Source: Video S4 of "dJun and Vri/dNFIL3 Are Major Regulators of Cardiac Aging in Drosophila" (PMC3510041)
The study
The authors compare gene expression in young and aging adult fly hearts, then alter candidate genes only in the adult heart and measure heartbeat in intact, anaesthetised flies of different ages.

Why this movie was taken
It belongs to the tests of oxidative stress. It shows one 60-day-old male, w/Y;UAS-mitoGFP/+; Hand-GS/UAS-Catalase-IR. RU486 in the adult food switches on the heart-specific driver, which expresses mitochondria-targeted GFP (labels the cardiac tube; bright in this greyscale image) and double-stranded RNA against Catalase, an enzyme that detoxifies hydrogen peroxide. The heart is filmed through the cuticle on a fluorescence stereomicroscope, in a single panel. Recordings were made at 32 frames/s, 1000 frames each; the caption gives the movie speed as 10 fps, probably playback. The file has 1000 frames but only about 500 distinct ones, so real time per frame is uncertain. No scale bar or clock is given.

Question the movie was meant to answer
How does the heart of an old fly with reduced cardiac Catalase beat, in rate, regularity and diameter?

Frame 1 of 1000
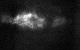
The system is the fly's dorsal vessel, a muscular tube under the dorsal midline of the abdomen. Paired cardiomyocytes, one layer thick, wrap their myofibrils around a central lumen. Hemolymph enters through valved ostia, and each contraction narrows the tube and drives it along. The beat is myogenic: ion channels in the cardiomyocytes set its rhythm, and calcium release and reuptake set how fully each cell contracts and relaxes. Tracheae deliver oxygen separately, so a fly can survive a badly failing heart.

These cardiomyocytes work constantly and are packed with mitochondria, a major source of hydrogen peroxide. Here they are 60 days old and carry RNAi against Catalase, so peroxide probably lingers and could damage channels, calcium handling or sarcomeres. The movie asks whether rate, rhythm or diameter suffers.

In this frame mitoGFP shows that the driver is active in the heart. The brightest, broadest stretch is probably the conical chamber, with a dimmer stretch beyond a dark gap. That gap may be overlying cuticle or depth rather than missing muscle. The patchy signal fits mitochondria-rich muscle, but the dark pocket within it could be lumen, an ostium or thinner wall. One frame cannot tell contraction from relaxation, so this is only the reference for wall position.

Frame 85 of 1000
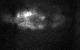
The heart is beating in prolonged contractions, then takes a long rest. The cardiomyocytes contract strongly from frames 7, 27 and 47, drawing the chamber's walls together, pulling its narrow neck inward and crowding mitoGFP into less space. Each time the wall stays narrow for about six to ten file frames, and during the third it starts to reopen at 51 and tightens again by 53. Membrane repolarization or calcium clearance may be slow, or a second excitation may arrive before the first has been cleared. After about 57 the wall reopens and no contraction interrupts it until 85, so the pacemaker is silent for longer than in the two earlier gaps.

During that rest the chamber keeps spreading and is widest here, as elastic recoil and alary muscles probably go on opening it. The dark pocket enlarges with it, so it is more likely hemolymph-filled lumen than thin wall. Frame 1 was only nearly relaxed.

The dim segment beyond the gap stays narrow while the main chamber is already reopening, as near 15, 33 and 55. It therefore relaxes last, which probably means it was also excited last.

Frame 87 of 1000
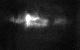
The cardiomyocytes go from their widest relaxation to strong contraction within two file frames, apparently a single recorded step, so this is a rapid systole. Both chamber walls close in and the lumen shrinks to a small pocket, which should expel hemolymph. The neck end is drawn well into the chamber, towing the neck behind it, so the heart shortens lengthwise as well as narrowing. Spiral myofibrils or the longitudinal fibres known to lie along the adult heart (PMC4482443) could produce that pull. MitoGFP brightens as the wall bunches up, although a change in focus could contribute.

The neck end and mid-chamber have completed nearly all of their movement, the gap end about two thirds, and the dim segment beyond the gap only about half. Excitation therefore probably enters at the neck end and spreads between coupled cells toward the dim segment, triggering calcium entry and release as it goes. The long rest before this beat has not weakened it: this old, Catalase-RNAi heart can still contract fast and strongly.

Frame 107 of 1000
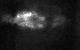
The heart contracts a second time before it has relaxed fully, and only then opens into diastole. After the systole at 87 the wall stays bunched through 91. At 93 the neck end has slid back outward and the chamber is partly open, but by 95 the wall is drawn together again, and it stays so at 97. No fuller relaxation separates the two contractions, so this is a doublet inside one long contracted spell. Slow repolarization or residual calcium could trigger such early firing; in other work, aged wild-type fly hearts show early afterdepolarizations (PMC5459509). The Catalase link is a guess.

From 97 the neck springs back by 99, then the chamber spreads more gradually to 107 as the lumen enlarges. Calcium reuptake lets the myofibrils release, and elastic matrix and alary muscles probably pull the wall open, drawing hemolymph in.

The dim segment is narrowest at 93, between the chamber's two contractions, after lagging behind the chamber at 87. It is therefore finishing the first contraction rather than leading the second. One doublet is an uneven event but does not yet establish arrhythmia.

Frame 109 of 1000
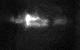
The cardiomyocytes fire another strong systole, going from the widely relaxed state at 107 to contraction at 108-109 in one recorded step. The neck end is pulled into the chamber and bunches into a dense transverse band of mitoGFP, while the side walls converge and leave only a narrow lumen. Myofibrils are probably shortening the heart both around and along its axis, expelling hemolymph.

The dim segment has only half narrowed and the gap end about two thirds, although the neck end is already near its systolic limit. As at 87, the wave probably starts at the neck end and runs toward the dim segment.

The timing is uneven. The contraction at 95 followed that at 87 by about eight file frames, with only partial relaxation between them, whereas this one comes about fourteen frames later, after a full reopening. The long rest before 87 was longer still. Over these few beats the aged Catalase-RNAi heart still makes large diameter changes, but short and long intervals are mixed. Uncertain frame timing prevents a firm rate.

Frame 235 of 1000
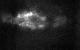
The aged Catalase-RNAi heart alternates between long contracted spells and long rests of uneven length. Its cardiomyocytes contract at 109, stay narrow until about 115, then remain relaxed from about 121 to 143. Further contractions start at 145, 171, about 185 and 205, after gaps of very different length. Within the spells at 147-157 and 205-217 the wall reopens partly and tightens again, at 153 and 211, as it did near 93. Repeated excitation before full relaxation would produce this, perhaps because repolarization or calcium clearance is slow. The heart then rests again from about 219 to 235.

Contraction remains strong and the chamber refills to a similar width each time, with no lasting contracture or progressive dilation.

At 145 the neck end and mid-chamber have begun to shorten while the gap end and dim segment are still fully open, so this wave starts at the neck. At 173 the neck is already sliding back while the dim segment is still at its narrowest, as expected if cells excited first also relax first. This irregular rhythm could come from pacemaker or repolarizing currents or from calcium handling; the movie does not report which.

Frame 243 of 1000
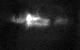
The old heart ends a long rest with another strong systole. From 235 to 239 the chamber wall stays wide and nearly still with its lumen open, the end of a diastole that began near 219. Calcium is presumably low throughout, and the pacemaker has been silent for about twenty file frames, one of the longer rests so far.

By 241 the cardiomyocytes are already shortening, though this image may blend motion. The dim segment has fully narrowed and the chamber's gap end is well on its way, while the mid-chamber is less than half contracted and the neck is only partly drawn in. By 243 the neck end has moved farther into the chamber and packed its mitoGFP into a dense band.

The gap side therefore probably leads this beat, unlike those at 87, 109 and 145, in which the neck end moved first and the dim segment last. A second pacemaker site may have fired after the rest, although the neck's longer travel complicates the comparison. Despite Catalase RNAi, contraction remains strong.

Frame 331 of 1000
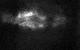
After the systole at 243 the aged Catalase-RNAi heart goes through a run of closely spaced contractions, then returns to separate beats. Between 243 and 263 the cardiomyocytes tighten again at 247, 251, 259 and 263, with only partial reopening between most of them, so the chamber has little time to fill. Rapid re-excitation could produce such a run. The heart then relaxes by about 267, contracts briefly at 277, contracts for longer at 289-295 and 309-315, and rests wide at 323-331.

The beats at 277, 289 and 309 move first at the neck end, with the dim segment last, so the gap-first order at 241 did not persist. After 315 the neck end extends and the chamber starts to reopen at 317 while the gap end and dim segment are still narrow, so this is relaxation following a neck-first beat.

The chamber at 331 is about as wide as in earlier rests, so its wall is still distensible, and calcium removal and wall recoil still allow full refilling when time permits. The intervals between beats vary clearly, so the rhythm is irregular here.

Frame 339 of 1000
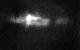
The old heart holds full relaxation from 331 through 335 and then contracts from the neck end. At 337 the cardiomyocytes there have already shortened, pulling the neck inward and packing mitoGFP into dense patches, while the gap end is still wide, its lumen open and the dim segment as broad as in diastole. By 339 the gap end and dim segment have narrowed too, and the lumen is nearly closed.

This frame catches the neck-first order that other beats showed only as a lag of the dim segment. Blended motion is a weaker explanation, since the dim segment had not moved at all. At 241 the gap side led, so the wave can probably start at either end. In adult flies, nerves reaching the heart are reported to direct retrograde contractions from the aorta end while a caudal pacemaker drives the other direction (PMC3003684), so a change of direction need not reflect age or Catalase loss. Contraction remains strong whichever end leads.

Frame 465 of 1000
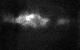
The aged Catalase-RNAi heart beats at uneven intervals while still moving between the same extremes. New contractions start at about 339, 353, 361, 379-381, 405, 431 and 459, between eight and about twenty-eight file frames apart. The cardiomyocytes reopen fully before 361 and again at about 393-403 and 419-427, but some contractions begin after only partial relaxation, as at 353. During the spells from 405 and 431 the wall tightens, partly reopens and tightens again before it finally relaxes, probably because the cells are re-excited early. By 465 it is relaxing after a systole at 459-463, with the neck end extended and the dim segment still narrow.

The leading end also varies. At 457 the neck end shortens while the dim segment is still open, but at 429 the dim segment and the gap end narrow first, while the mid-chamber is still broad. At 431 the chamber contracts and the dim segment has already widened again. A wave entering from the gap side would do this, so two pacemaker sites may be competing. Systolic closure and refilling remain substantial, so timing is more disturbed than contractile strength.

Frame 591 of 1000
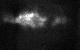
The old heart spends much of this stretch contracted, because new contractions often begin before the last has been fully released. The cardiomyocytes relax after 465, contract at about 475, and tighten again from 483 to 491 after only partial reopening. A fuller diastole follows at 495-503. Contractions then start at 505, 523 and 537, and the one at 537 is prolonged: the wall peaks again at 545, partly reopens at 547-549 and tightens once more at 551-555. After a rest at about 561-569 the heart contracts from 571, again with two peaks, and briefly at 587. At 591 it is relaxing, with the chamber and dim segment broad.

Starting intervals range from about eight to thirty-four file frames, so the rhythm is irregular rather than slowly drifting. Re-excitation during incomplete relaxation would explain both the double peaks and the shorter rests; prolonged repolarization or slow calcium removal are possible causes.

The main beats from 505 to 537 narrow at the neck end first and in the dim segment last. Each full systole still packs mitoGFP into a band at the neck end and leaves only a slit of lumen, so the contraction itself looks strong.

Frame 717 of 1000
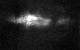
The old heart settles into more even spacing, but many of its contractions are doubled. Main contractions start at about 599, 619, 641, 665, 689 and 715, twenty to twenty-six file frames apart. Within most of these spells the cardiomyocytes tighten, give way partly and tighten again, for example at 625, 647, 669 and 703. The chamber therefore stays narrow for about half the time and often begins the next beat before it has opened to its greatest width, so filling time is probably reduced.

At 675, while the gap end and dim segment are still reopening, the neck-end cardiomyocytes shorten again, drawing the neck inward and packing mitoGFP into a dense band. The rest of the chamber does not follow: by 677 the neck has extended and the heart goes on relaxing to 685. This is probably a local, premature excitation that started at the neck end and failed to spread into cells that were still refractory.

The next beat is different. The dim segment narrows at 687 before the chamber contracts at 689, so the gap side probably leads. By 717 the chamber and dim segment are narrow in full systole. Catalase loss cannot be blamed from this fly alone.

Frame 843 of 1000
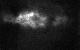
The old heart's timing varies from beat to beat, while each full systole and refilling reaches much the same shape. After the contraction that peaks at 717-721 the cardiomyocytes relax only partly by 727, contract again at 729-731, and then rest from about 735 to 747. Further contractions start at about 749, 773, 789, 805 and 829, fourteen to twenty-four file frames apart. Several of these spells have two peaks, with the wall partly open between them, as near 777 and 793, and another contraction at about 819-821 begins before the chamber has fully reopened. At 843 the wall is again wide.

The rest at 735-747 is the longest in this stretch, and the chamber opens widest there, so filling probably depends on how soon the next excitation comes. Repeated early excitation would instead cut filling short.

At 715, 749 and 805 the neck end shortens well before the dim segment, so these waves probably run from the neck. Preserved shape with variable timing points to repolarizing currents, pacemaker channels or calcium-driven triggering rather than failing sarcomeres, but that is a guess, as is any role for peroxide. The heart shows neither arrest nor lasting contracture.

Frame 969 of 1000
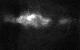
The old heart still contracts strongly and refills, but its rhythm remains irregular and includes a long rest. The cardiomyocytes contract at 847-855, tighten again at about 861 after a brief partial relaxation, and contract at 873-881 and briefly at 893. A further systole at 907-915 again yields partly, at 911, and recovers before the wall reopens. The chamber then stays relaxed and slowly widens until 939, about twenty file frames or more without a contraction. A strong systole at 941 ends this rest and is followed by a contracted spell lasting until about 953, and then by another contraction at 965-967.

At 969 the heart is only partly relaxed: the neck end has lengthened while the gap end and dim segment are still narrow, as expected if they were excited last.

The intervals between the main contractions range from about fourteen to thirty-four file frames. Doublets and a long rest within the same stretch suggest that both early re-excitation and delayed pacemaker firing disturb the beat. The chamber opens widest at the end of the long rest, so wall recoil and calcium removal still work when given time. Without a control, Catalase's contribution stays unknown.

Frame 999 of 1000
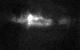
The old heart fires twice more before its last strong systole, so this stretch contains short beats rather than a long pause. At 971 the cardiomyocytes tighten again before the relaxation seen at 969 is complete. They reopen from 973 to 979, contract at 981, and are already giving way at 983. That beat is brief: the chamber is broad again by 985 and keeps widening to 995. The next systole is complete at 997-999, about sixteen file frames after the one at 981.

At 995 the neck end has already been drawn inward while the mid-chamber, gap end and dim segment are at their widest. The wave therefore starts at the neck, and the hemolymph it displaces may help to stretch the still-relaxed part. By 997 the chamber has closed, and by 999 the dim segment has narrowed too, with mitoGFP packed into a dense band at the neck end.

A re-contraction, a short beat and a long, strong one within thirty frames show how variable the contractions are, while the last one shows that the sarcomeres can still shorten fully. Altered ion currents or calcium cycling could be responsible, but one fly cannot separate age, Catalase loss and anaesthesia.

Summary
The fly heart is a myogenic tube. Excitation spreads between coupled cardiomyocytes, calcium drives shortening, and calcium removal plus wall recoil reopens the lumen. MitoGFP outlines this muscle and brightens as its mitochondria crowd together.

The 60-day-old Catalase-RNAi heart beat throughout the movie, but irregularly. Systole developed within about one or two recorded steps (85–87, 107–109), narrowing the chamber and dim segment and pulling the neck inward. The wall then often stayed narrow for ten file frames or so, with a partial reopening and a second tightening (87–97, 147–157, 205–217, 537–555), before relaxing over roughly ten more. Rests were uneven: long at 59–85, 121–143, 219–239 and 921–939, very short during the run at 243–263. Most beats began at the neck end and reached the dim segment last (145, 337, 457, 995). At 241 and 429, and probably 687, the gap side led. At 675 the neck end contracted alone. Wide diastoles and tight systoles recurred to the end, with no arrest.

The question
Largely answered for this fly. It made about 47 full contraction–relaxation cycles, or about 60 contractions if the larger re-contractions are counted. Cycle starts were 8 to 40 file frames apart (median about 20, standard deviation about a third of the mean). If 1000 file frames span 31 s, that is about 1.5 cycles, or 2 contractions, per second; if only distinct frames advance time, twice that. The slower reading is probably right if the 10-day-old fly's movie shares this timing, since that fly would otherwise beat at about 9 to 11 per second. The chamber's outer width falls by about a quarter to a third in systole, with no scale for absolute diameter. In the single 60-day-old control movie, rests are also irregular, some even longer, but contractions are mostly brief; with Catalase overexpressed at 60 days they are briefer still. Prolonged, doubled contractions are therefore what most distinguishes this fly from those two, whereas pauses are not. With one fly of each kind, this is suggestive only.

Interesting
1. Contractions are often prolonged and doubled (93–97, 153–155, 545–555). Early re-excitation could cause this: aged wild-type fly hearts, and young ones lacking the repolarizing channels sei or KCNQ, show early afterdepolarizations (PMC5459509). Peroxide acting on such channels is a guess. I am confident of the doublets, not the cause. Intracellular recording with Catalase reduced or raised would test it.

2. The leading end switches. Neck-first is usual (36 of 47 main beats), gap-first rare but clear at 429. Retrograde beats in adult flies are thought to be directed by nerves at the aorta end, against a caudal pacemaker (PMC3003684). If the neck points toward the aorta, as seems probable, most beats here are retrograde. Imaging calcium at both ends would show whether two sites compete.

3. The chamber shortens lengthwise as well as narrowing, towing the neck (107–109). I am confident of the movement, not its cause: spiral myofibrils or the longitudinal fibres of the adult heart (PMC4482443) might pull. Weakening each layer separately would test this, and diameter alone may underestimate ejection.

